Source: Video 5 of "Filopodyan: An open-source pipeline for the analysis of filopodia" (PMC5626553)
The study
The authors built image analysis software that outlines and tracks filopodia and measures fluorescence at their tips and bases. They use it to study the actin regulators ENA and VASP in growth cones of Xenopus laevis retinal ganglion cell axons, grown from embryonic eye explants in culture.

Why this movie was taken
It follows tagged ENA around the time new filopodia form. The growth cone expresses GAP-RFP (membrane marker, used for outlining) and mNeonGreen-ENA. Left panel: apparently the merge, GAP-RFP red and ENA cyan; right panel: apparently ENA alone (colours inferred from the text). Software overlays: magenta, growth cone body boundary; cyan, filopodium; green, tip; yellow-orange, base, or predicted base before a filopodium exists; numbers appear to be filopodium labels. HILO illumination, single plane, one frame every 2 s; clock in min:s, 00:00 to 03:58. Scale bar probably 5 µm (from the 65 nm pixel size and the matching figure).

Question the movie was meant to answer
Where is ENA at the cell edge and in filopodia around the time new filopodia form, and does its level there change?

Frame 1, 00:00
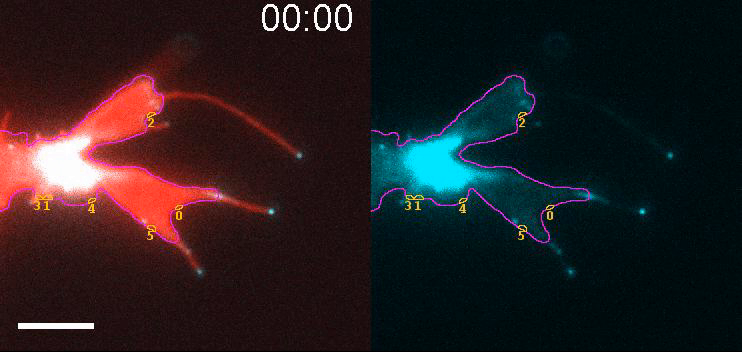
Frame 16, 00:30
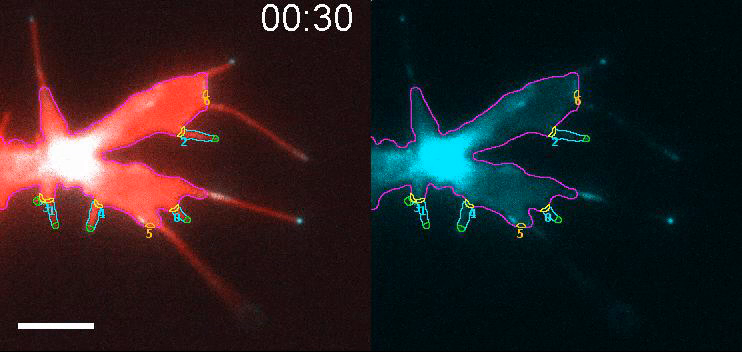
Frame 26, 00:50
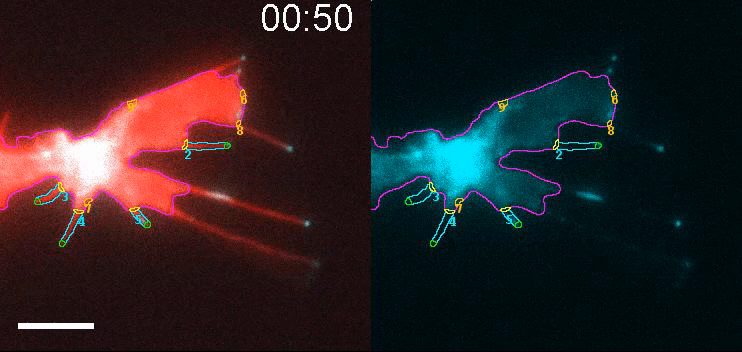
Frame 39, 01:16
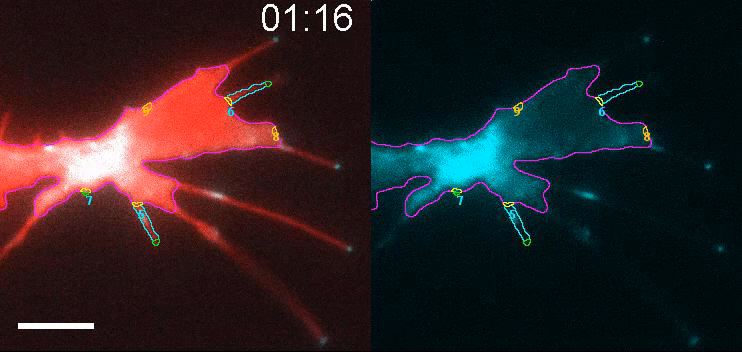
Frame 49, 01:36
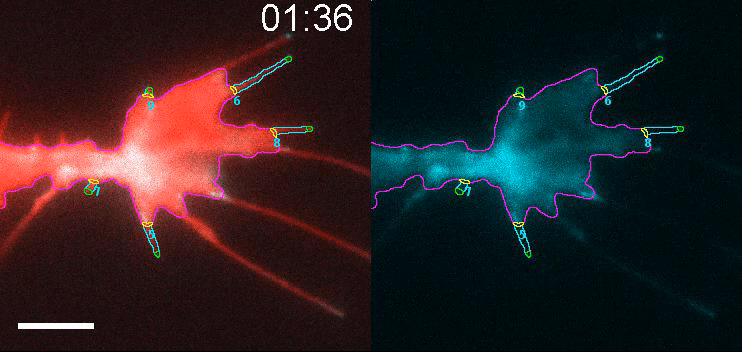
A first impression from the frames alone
A bright ENA streak keeps its position for the whole movie while membrane spreads over it, withdraws past it and returns. Seen: the streak holds its place and roughly its orientation from 00:00 to 03:58 as lobes around it move by several micrometres. It is far richer in ENA than the exposed shaft beyond it. Known: Ena/VASP proteins also occupy adhesions in other cells. Inference: it is an adhesion or the anchored root of an actin bundle that outlasts the filopodium's visible shaft and may be a fixed point for later protrusion.

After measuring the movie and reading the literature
ENA patch stays put while membrane moves
In one moving nerve growth cone, one patch of the actin-building protein ENA near the root of a long filopodium stays within a few tenths of a micrometre for four minutes while the edge of the cell body moves over it, back and over it again, as an attachment to the surface below would.

One streak in one growth cone was followed, and nothing here identifies it molecularly. No adhesion or actin marker was imaged and rearward flow was not measured, so "adhesion" is inference.

What is seen is solid. The ENA streak is found near one point in 119 of 120 frames, with a scatter of about 0.12 um, a full range of 0.67 um along its axis and a slope of 0.03 um/min. A map that needs no tracking agrees to about 0.4 um. It is not perfectly constant: it looks longer when first covered, and overlays hide part of it in the middle of the movie. 

The body outline starts level with the streak, falls 2.9 um behind, passes 1.9 um beyond, withdraws just behind its centre (0.5 um), and ends 4.9 um beyond. The second withdrawal is therefore marginal, and a shaft or stub always covers the streak. ENA relative to membrane is about six to seven times the distal shaft and three times the shaft just behind, on display values. Membrane signal is also about doubled there.

The distal shaft blurs out of view at frames 55-59 while the streak stays. Once, at frames 84-87, another filopodium comes into view joined to a stub at the streak's outer end, and a lobe spreads along it. Whether the streak causes this is untested.

Repeats are weak. Of four other movies examined, one, with VASP, has a patch that the edge covers, uncovers and covers again; it is one of six spots tracked, and it fades. Neither of the two other ENA movies, both cropped, shows one by eye. 

An adhesion to the coated dish is still the best reading, about 70%: it explains the fixed position, the alignment and the indifference to the moving edge. An anchored bundle root, or an aggregate stuck to the glass, cannot be excluded. 

The source paper shows the streak unmarked in Fig. 4 D, and the text read does not discuss it; Figs. 5 and 6 were not opened. The nearest paper opened shows fibroblast shaft adhesions overrun by cycling lamellipodia and says shaft adhesions recruit VASP. The 2002 growth-related paper on shaft adhesions could not be opened. What is left as new is one ENA example in a retinal growth cone: a new case of a known kind.

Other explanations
1. Anchored root of an actin bundle with no adhesion of its own, about 14%. For: aligned with the shaft. Against: a free root is expected (established knowledge) to flow or swing, and drift is 0.03 um/min. But rearward flow in this growth cone was never measured, so this is not excluded. 
2. ENA aggregate or fluorescent material stuck to the glass, about 8%. For: immobile, long-lived, single case, 0 of 2 other ENA movies. Against: always on a cell process, aligned with it, variable length, some RFP swelling. 
3. Thick shaft or membrane fold, about 5%. For: RFP is about 2-fold higher there, and a bright RFP ridge runs to it at frames 55-75. Against: ENA/RFP rises 6-7-fold distally and 3-fold proximally, with display clipping as a caveat. 
4. Focus alone, about 3%. Against: the distal shaft is in focus in RFP at frames 21-42 yet ENA-poor.

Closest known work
Nearest opened: PMC4167701 (passages). Beta3-integrin filopodium shaft adhesions in rat fibroblasts are overrun by advancing and retracting lamellipodia, elongate and mature; its introduction says shaft adhesions recruit VASP. Same: elongated shaft adhesion with the edge cycling over it. Left as new: ENA as the marker, in a Xenopus RGC growth cone, n = 1, identity as adhesion unproven. 
PMC11006392 (passages): same kind of neurons; TOCA-1 and Ena puncta along filopodia, sometimes at bases and shafts, in fixed cells; re-extension when a lamellipodium reaches a static tip or another filopodium merges. The passages read describe no fixed Ena streak. 
PMC6758076, Steketee and Tosney 2002: not openable. Its title, 'Three functionally distinct adhesions in filopodia: shaft adhesions control lamellar extension', suggests it may be closer still, in which case less is new. Untested. 
Abstract openings only: PMC6639384 (VASP exchanges quickly at focal adhesions), PMC7239657 (Ena/VASP at focal adhesions), PMC6345628 (adhesion proteins on filopodium shafts).

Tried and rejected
Drift of the streak: slope 0.033 um/min, so none detected. Frozen or spliced frames: none. Membrane thickness as sole cause: unlikely from ENA/RFP. Absolute ENA over time: not used because of saturation and haze. Persistence map on Video 10: failed, dominated by overlays and clock text. My first claim that Video 6 showed two patches crossed over and back was wrong: only one of the two was.

